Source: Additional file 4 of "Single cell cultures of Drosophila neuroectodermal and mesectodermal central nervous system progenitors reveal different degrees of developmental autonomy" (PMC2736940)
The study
The authors remove single precursor cells of the central nervous system from defined positions in Drosophila embryos at early gastrulation (about stage 7/8), before their first postblastodermal mitosis, and grow each one alone in culture. They compare its development with that of precursors in the intact embryo, asking what depends on the cell itself and what on outside signals.

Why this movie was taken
It follows one cell from the most ventral domain of the neuroectoderm, cultured on glass in serum- and insulin-supplemented Schneider's medium. It is a single-panel, greyscale transmitted-light time-lapse with no fluorescent marker; the donor genotype is not stated. Recordings were made at about 22°C. The printed clock gives real time of day and runs past midnight, from about 15:53 to 02:02, about 10 h. The frame interval is not stated and there is no scale bar. Author labels may appear: GMC, ganglion mother cell; P, progeny. The meaning of "OUT" and "*1" is not explained.

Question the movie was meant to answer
How does a single neuroectodermal progenitor behave when grown in isolation: does it divide, in what manner and when, and what do any resulting cells do?

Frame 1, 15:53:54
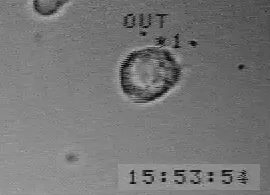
This is a single neural progenitor from the most ventral neuroectoderm, cut off from the epithelium that normally surrounds it. In the embryo, Notch-Delta signalling between neighbours lets some of these cells become neuroblasts, which leave the epithelium, while the others stay behind as epidermal precursors. A neuroblast then divides unequally and repeatedly: Par proteins and aPKC at one pole restrict determinants such as Prospero and Numb to the other, where a small ganglion mother cell (GMC) buds off. Most GMCs divide once more, giving neurons or glia. The culture asks how much of this programme one cell can run without neighbours, epithelial polarity or a basal surface; the medium still supplies serum factors and insulin.

The cell now appears undivided and in interphase. A clear central zone, most likely the nucleus with a greyer body inside that may be the nucleolus, sits within granular cytoplasm, with no sign of a furrow. Given its age at removal, it is probably in G2 of cycle 14, waiting for String/Cdc25 to trigger its first postblastodermal mitosis. It has lost its columnar epithelial shape and rounded up, and it extends no processes. Another cell lies at the edge of the field without touching it, so contact signalling is absent, though secreted factors cannot be excluded.

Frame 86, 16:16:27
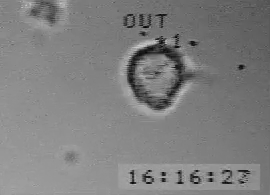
The progenitor is still one cell, but its cortex is active and it may be approaching its first division. Its outline shifts from round to oval to angular within minutes, and by 16:16 it has drawn out and tapers toward one end. Actomyosin contracting unevenly under the membrane, with patchy grip on the glass, would explain such reversible changes. A thin, blurred extension appears on one flank by 15:58, fades, and is clear again at the same place at 16:16, so the cell does put out a process after all. It is probably a protrusion or an adhesive tether rather than an axon, since the cell has not yet divided.

Inside, the clear zone now fills most of the cell, with granular cytoplasm confined to a rim and faint streaks near the centre. A forming spindle that excludes organelles could produce this, but so could nuclear swelling, flattening or refocusing. No furrow is visible, so the taper alone does not show an unequal division.

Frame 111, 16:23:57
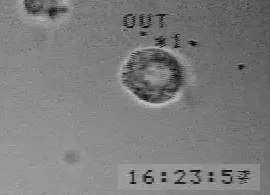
The progenitor is still undivided, and its taper was not the start of cleavage: it drew back into a nearly round cell within about two minutes, and no furrow has formed. Actomyosin pulling evenly around the cortex, or a loosened grip on the glass, would explain this. Rounding also precedes mitosis, but here it could simply be part of the cell's continuing shape changes.

The process on its flank is short-lived. It is a straight, thin spike at 16:19, a short stub lower on the same side by 16:21, and only a faint shadow by 16:23. Such turnover fits an actin-rich protrusion swinging or retracting better than a stable tether, and argues further against an axon.

By 16:23 the clear zone has shrunk to a small central area, with granular cytoplasm spread around it. This weakens the case for a spindle already forming. Organelles may have moved back over the nucleus, though a focus change could look similar. Interphase or early prophase both remain possible.

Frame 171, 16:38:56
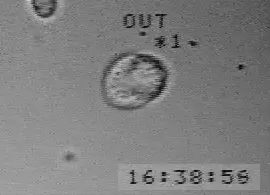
The progenitor is still one cell, but it may now be entering mitosis. Until about 16:31 its cortex stays restless: the outline turns angular, and blurred processes reappear on the same flank, with a corner of the cell drawn toward one. By 16:34 the process is no longer visible and the cell rounds up, staying smooth through 16:36. Loss of adhesion and a stiffening actomyosin cortex would explain this, as in mitotic rounding elsewhere, though this cell has rounded before without dividing.

Within the next two minutes it becomes a smooth oval and shifts about a quarter of its width across the glass, consistent with a weakened grip. Inside, the clear area spreads nearly to the rim on one side, with greyer material crossing between two paler regions. A spindle elongating the cell could produce this, but so could rolling, flattening or a focus change. No furrow or size difference between the ends is visible, so neither cleavage nor asymmetry is established.

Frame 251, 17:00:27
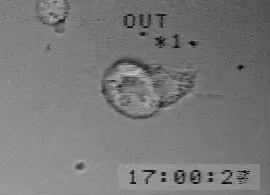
The progenitor has divided unequally, so it can carry out a neuroblast-like division without an epithelium around it. Cleavage is quick: one oval cell at 16:38:56 has become two round cells by 16:40, so the paired pale regions seen just before were probably a late mitotic spindle. The smaller daughter, labelled GMC1, is about 0.7 times the width of its sister, roughly a third of its volume if both are spheres. An off-centre spindle and uneven cortical contraction, set by cell-intrinsic Par/aPKC polarity, could explain this; inheritance of Prospero or Numb cannot be seen here.

The daughters stay pressed together and behave differently. The larger cell, presumably the neuroblast, bulges at 16:42 and again at about 16:46, as the cortex often does when it relaxes after cytokinesis, then becomes smooth and round by 16:57. A clear central area from 16:49 suggests its nucleus is re-forming. GMC1 is at first compact and round, but it tapers and flattens onto the glass from about 16:52, with faint thin processes at its free end. These are probably adhesive protrusions; nothing yet identifies an axon.

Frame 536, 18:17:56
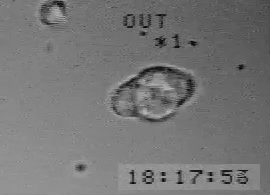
The large daughter has divided unequally again, so it behaves as a self-renewing neuroblast, and repeated budding does not require an intact epithelium. It too has thin processes at its free edge from about 17:02 to 17:24; it then loses them and becomes smooth and round by 17:29-17:34, the same mitotic rounding that came before GMC1. The furrow appears between 17:34:48 and 17:35:52, about 56 minutes after the first, and cuts off GMC2, about three quarters of the neuroblast's width. The neuroblast is smaller than before, as expected if it buds faster than it regrows.

GMC2 emerges well away from GMC1. Embryonic neuroblasts normally divide perpendicular to the overlying epithelium and, unlike larval ones, do not keep a fixed axis in isolation (PMC6138640), which could explain this; the daughters may also have shifted before cleavage.

GMC1 keeps thin processes until about 17:44 and has largely lost them by 17:55, which favours temporary adhesive protrusions over an axon. By 18:05 the GMCs flank the neuroblast, and by 18:17 the trio has compacted, probably through cell-cell adhesion. The neuroblast rides partly over GMC1, so their boundary is blurred; neither GMC has visibly divided.

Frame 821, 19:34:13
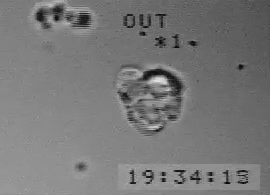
GMC1 divides into two cells of equal size, the terminal division expected of a GMC, so a daughter of the isolated cell completes this step too. It first becomes compact and dark-rimmed by 18:30, partly beneath the neuroblast, then stretches crosswise and cleaves between 18:44:46 and 18:46, two hours and six minutes after its birth. The authors mark both products P (progeny). They are nearly identical in width, unlike the 0.7 ratio at GMC1's birth, so the neuroblast and its daughter divide in different ways in the same dish. Whether the two differ in fate, as Numb and Notch make many sibling neurons differ in the embryo, cannot be seen.

The neuroblast sits above its daughters and hides GMC2 until it reappears on the other side by 18:49. One of GMC1's progeny soon loses its roundness and draws out a pointed end, present at 18:56-19:08 and a blurred stub at 19:21, more like a temporary protrusion than an axon.

GMC2 stands out as a single round cell until 19:32. By 19:34 a pale lobe and a darker one occupy its place, so it is probably dividing as well. The neuroblast may have budded again, but overlap would hide it. The separate material at the field edge breaks into dark, rounded bodies from about 19:20, as dying cells do in these authors' midline cultures, while the clone stays intact.

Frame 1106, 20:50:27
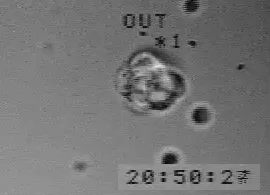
GMC2 has divided too: by 19:35 the authors mark two progeny (P) where it stood alone at 19:32, almost exactly two hours after its birth. GMC1 took two hours and six minutes, so both GMCs keep nearly the same cycle although born an hour apart. That regularity fits a clock carried within the cell, though serum and insulin may be permissive for it. The clone should now hold at least five cells: the neuroblast and two pairs of progeny.

The cells then pack into a tight ball. At 19:59 a clear membrane boundary outlines a small cell at one corner, and a rounded cell bulges from the side again and again, at 20:04, 20:11, 20:35 and 20:45, probably the same cell or two rolling in and out of the ball rather than repeated mitoses. The clone covers about the same area as it did at three cells and only about a quarter more than the single progenitor. That fits cleavage with little growth, as in embryonic neuroblast lineages, although cells stacked in depth could hide added volume.

Further neuroblast divisions are possible but hidden, since I cannot follow single cells here. The dark round bodies drifting past probably come from the material that broke up at the field edge, and are not progeny. No process extends from the clone about four hours after the first division.

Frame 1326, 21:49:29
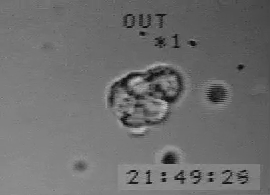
The clone loosens enough to show separate cells, then draws together again, so its cells still adhere while shifting against one another. By 21:30 clefts separate a large rounded cell, a smaller round neighbour and a cluster of less distinct cells. At 21:39 at least four outlines can be made out, and the neighbour has become squarish, probably by spreading on the glass or pressing against adjoining cells. The neuroblast and the two pairs of GMC progeny already make five, so at least one cell must lie under or over another, and the fine lobes at 20:50 need not mean new divisions.

The large cell stays rounded through 21:39, with high cortical tension or weak adhesion as likely causes. It is about two thirds as wide as the original progenitor and close to the width of GMC1 just before that cell divided. It could therefore be the neuroblast, shrunk by repeated budding, or a later GMC whose birth was hidden; I see no furrow or new bud from it. By 21:49 the clefts have narrowed, and a small pale body at the margin could be a bleb, a protrusion or a partly hidden cell. No sustained axon-like process is visible.

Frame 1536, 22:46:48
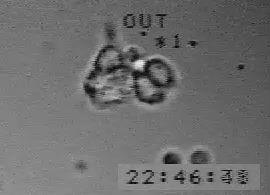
The large rounded cell has divided into two cells of similar size, unlike the unequal buddings that made GMC1 and GMC2 but like the pair that came from GMC1. It stays one smooth cell to 22:23, lengthens to an oval by 22:25, and a partition crosses its middle by 22:26. The two halves then share one outline and separate into distinct cells by 22:46. An oval stage followed within about a minute by a midline partition fits cytokinesis better than two stacked cells sliding apart. The simplest reading is a GMC's terminal division into two neurons or glia, which weakens the case that this cell was the neuroblast; a last, near-equal division of a shrunken neuroblast remains possible.

The clone also stretches out and shifts across the glass at 22:18, then recoils within nine minutes, so it grips the glass weakly while adhesion holds its cells together. From 22:43 another cell, in the main group, becomes conical and draws its apex out into a blurred process that lengthens over the next few minutes. It grows from the cell itself, so it is not passing debris, but a few minutes are too short to call it an axon. A small pale round body also lies between this cell and the new pair.

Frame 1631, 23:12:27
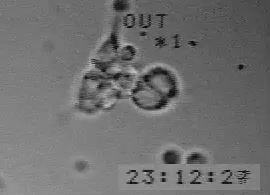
One cell in the clone has probably begun neuronal differentiation. The process at its apex has been present without a break since about 22:45, and by 23:11 it runs to the limit of view, with the cell body tapering into it in sharp focus. That persistence is unlike the spikes before division and fits a young axon supported by microtubules. It appears about six hours after the first division, without embryonic guidance tissue.

Two small, dark, round bodies come out of the clone's margin between this cell and the pair, one by about 22:51 and another by 22:55-23:00. The first moves outward beside the process and reaches its far part by 23:11, while the second stays beside the cell. Since the process was there before the body reached it, the body is not simply its growth cone. Both are more likely fragments of a small dying cell or shed cytoplasm; in the authors' midline cultures, dying progeny break into similar bodies.

A faint strand also leaves the clone's opposite corner from about 22:54. The two similar-sized cells remain pressed together, sharing one rounded outline with a clear partition by 23:08, which supports their being sisters. A faint strand stands out from their free side at 22:59-23:03 and then fades.

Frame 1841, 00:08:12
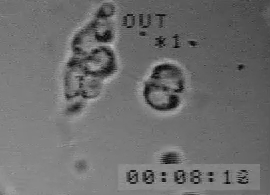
The clone pulls apart, but not completely: the presumed sister pair comes free of the other cells between 23:40 and 23:48, while a thin strand still spans the gap. The two sisters remain pressed together, so their adhesion outlasts that to the rest, perhaps helped by incomplete abscission. The facing cell of the main group is drawn to a point toward the pair as the gap opens, and a strand runs from that point to the pair at 23:48, 23:54-23:56 and 00:08, most likely an adhesive tether under tension. That cell rounds up by 00:08 with a dense rim; recoil or mitotic rounding could explain it, and no furrow is visible.

The presumed axon is hard to follow while a dark body covers its base at 23:20-23:35. After the body moves aside, a faint strand still runs past it and out of view at 23:41-23:52, and the cell tapers toward it again. The process has therefore probably persisted, though its tip and any growth lie outside the field.

Two more processes become clearer. The opposite corner draws out by 23:30, and a strand beyond it lengthens across the glass by 00:08. The sister pair also carries a blurred process on its free side, away from the group, from about 23:43 onward. Young neurites or adhesive protrusions would both fit.

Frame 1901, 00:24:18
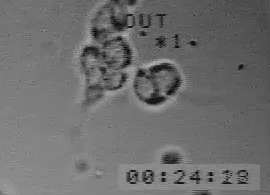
The clone is drawing back together: the gap to the sister pair narrows to almost nothing by 00:24, as the main group shifts toward the pair. The strand between the facing cell's corner and the pair is still there, clearest at 00:16. A thin membrane tether, probably actin-containing, could shorten and pull weakly attached cells together, although general cell motility could also close the gap.

The sisters stay joined while their partition turns from roughly crosswise to nearly facing the group, so the pair rotates as a unit. The facing cell regains an angular outline by 00:10 and does not divide, which favours recoil over mitotic rounding. The process on the pair's free side stays through these minutes, changing in length and focus but always leaving near the cleft between the sisters. Its persistence makes it more than a passing spike, though I cannot tell which sister extends it.

At the group's opposite end, the blurred tip becomes a tapered cell end leading into a long faint strand with a small thickening along it. The thickening moves little while the cell end shifts, so part of the strand is probably fixed to the glass and is paid out as the group moves. A young neurite anchored at its far end or an adhesive tail would both fit.

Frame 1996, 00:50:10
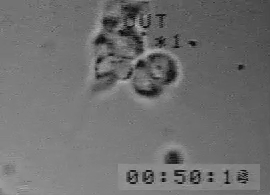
The clone has rejoined: the sister pair meets the facing cells by about 00:28–00:33 and stays against them to 00:50, with the boundary flattening into a broader contact. This supports the tether reading, and cadherin-like adhesion probably holds the cells once they touch. The whole clone then moves toward its far apical end by 00:50 while a nearby loose body barely moves, so its grip on the glass remains weak. The sisters still turn as a unit, their partition swinging crosswise by 00:33 and then oblique, and neither shows a new furrow. A pale area with a darker centre in the outer sister at 00:50 may be its nucleus and nucleolus.

The process on the sisters' free side is still clear to about 00:40 and then thins to a trace. At the opposite end of the group, the end cell alternates between blunt and pointed, but the strand beyond it stays in place throughout and becomes the clone's longest process. Such steadiness, while the cell body changes shape, favours a fine neurite over the brief spikes seen earlier. Much of its length may come from the clone moving away from an anchored tip, so growth is not proven.

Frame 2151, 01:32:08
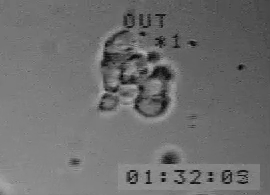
The clone is pulling together again, and its cells are rounding into more distinct units. Until about 01:17 the main group stays stretched toward its far apical end, while the opposite end cell tapers into a faint strand that by 01:10 is about one and a half times as long as the original progenitor was wide. The group then shifts back toward that end cell, and by 01:32 the cell is small, round and sharply bounded. The strand dims but can still be made out beyond it at 01:32. A slack adhesive tail would be expected to snap back when the pull eases, so its survival favours a neurite with its own internal support, although a tail stuck along the glass could also remain.

The sisters deepen the cleft between them by 01:10, compact into a smooth oval by 01:17, and by 01:32 lie lengthwise beside the group with their partition crosswise. Cortical tension and adhesion could round and flatten them together; no new furrow is visible, and the process on their free side is no longer evident. A pale cell or lobe now shows between the end cell and the sisters. At least five outlines can be distinguished, but it is probably less overlap, rather than a fresh division, that reveals them.

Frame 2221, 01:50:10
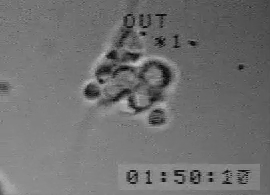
The clone is being stretched between two opposite processes, which strengthens the case that some progeny are becoming neurons. The apical cell rounds and draws back by 01:37, then tapers again from 01:43. By 01:50 it narrows into a strand running out of view. At the other end the long strand is still in place, as it was before the group shifted back, so it is a lasting structure and not a spike. Microtubule-supported neurites would explain this, but adhesive tethers under tension could look similar without a neuronal marker.

By 01:50 the lower strand joins a tapered edge beside the formerly pale cell, while the small end cell is dark, round and separate. I may therefore have assigned that strand to the wrong cell; overlap leaves its origin uncertain. The end cell's darkening could reflect rounding, a focus change or early death.

The sisters stay attached but shift obliquely. The upper one becomes distinctly round by 01:47, probably through cortical tension, with no furrow. The dark body now beside them drifted in from outside and is not a new daughter.

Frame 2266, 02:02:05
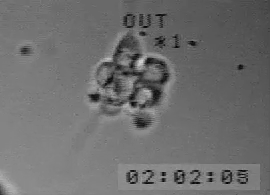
The clone ends as a compact cluster with a process at each end, the strongest sign yet that some progeny are becoming neurons. Tension eases between 01:52 and 01:54: the apical cell shortens into a teardrop, yet a faint strand still continues beyond its tip. The opposite strand has now been traceable for close to two hours, through stretching, return and compaction of the group, which favours a microtubule-supported neurite over a slack adhesive tail. Without a neuronal marker, axon identity remains probable.

That strand leads to the pale lower cell, while the small dark end body moves independently, so my earlier assignment to the end cell was probably wrong. The body looks double at 01:58-02:00 and shrinks to a dense remnant by 02:02. Rounding, darkening and breaking up in this order suggest a dying cell, as in the authors' midline cultures, but a shed fragment is possible. A pale body beside the sisters at 01:57–01:59 is gone by 02:02, more like a bleb or loose material than a daughter.

The sisters remain paired without a new furrow. About six cell outlines are visible, the number that the divisions seen so far would give; overlap prevents an exact count.

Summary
A single ventral neuroectodermal progenitor carried out a neuroblast-like programme on glass, without its epithelium. It stayed undivided and restless for about 45 minutes, extending and withdrawing thin protrusions. It then rounded up and divided unequally at about 16:39–16:40, giving a large daughter and GMC1. The large daughter, behaving as a self-renewing neuroblast, budded GMC2 at about 17:35, some 56 minutes later. Polarity proteins that displace the spindle and sort fate determinants probably drive this, as in other neuroblasts; none is visible here.

Each GMC then divided once, about two hours after its birth, and the authors mark the products as progeny. GMC1 split into two equal cells at about 18:45; GMC2 divided at about 19:33–19:35, with overlap hiding the details. The clone covered little more area than the progenitor, so cleavage outpaced growth. At 22:25–22:26 another rounded cell divided into two similar cells. That pair was pulled away from the group by 23:48, stayed linked by a thin strand, and rejoined it by about 00:33. From about 22:45 the clone sent out lasting processes: one at the apical end, one at the opposite end that is traceable for about two hours to the close, and a shorter-lived one from the sister pair. With about six visible outlines, it ended with a probable neurite at each end.

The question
The movie largely answers the question. The isolated progenitor divides, first about 45 minutes into the recording, and both divisions of the large cell that can be followed are clearly unequal. The smaller products divide once more; for GMC1 this is clearly an equal division. Two-hour GMC cycles, nearly the same for cells born an hour apart, suggest timing carried within the cells. The progeny mostly stay together and some probably extend neurites. Later neuroblast divisions, the identity of the cell that divided at 22:25, the exact cell number and the inheritance of determinants cannot be seen. No marker confirms neurons or glia. One cell without an intact-embryo control cannot separate intrinsic timing from effects of serum, insulin or secreted factors.

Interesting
1. GMC2 emerged well away from GMC1. Embryonic neuroblasts do not keep a fixed division axis without epithelial cues, unlike larval ones (PMC6138640), so this one may have reoriented. Confidence is low to moderate, because the daughters could have moved before cleavage. Imaging labelled centrosomes and aPKC through successive divisions, with and without an attached epithelial cell, would test this.

2. The paired cells drew apart and rejoined while a faint strand spanned the gap (23:48–00:16) and the pair stayed joined to each other. A contractile tether may reunite the clone, and incomplete abscission may hold the sisters. The strand and reunion are clear; the mechanism is a guess. Membrane and actin labels, laser cutting of the strand, and a midbody marker would test it.

3. Early and late processes differ. GMC1 extended thin processes within about 15 minutes of birth and lost them by about 17:55, whereas the late strand opposite the apical cell survived stretching and compaction of the clone. Early ones may serve adhesion, late ones axon growth. Confidence is moderate, because a strand can also lengthen when the clone moves away from an anchored tip. Labelling actin, microtubules and a neuronal membrane marker, and varying the substrate, would distinguish them.

4. Small cells or fragments beside the clone darkened and broke up (from about 22:50, and at 01:49–02:02), resembling the dying progeny in the authors' midline movies. Some death among the progeny is possible; a caspase reporter would test it.

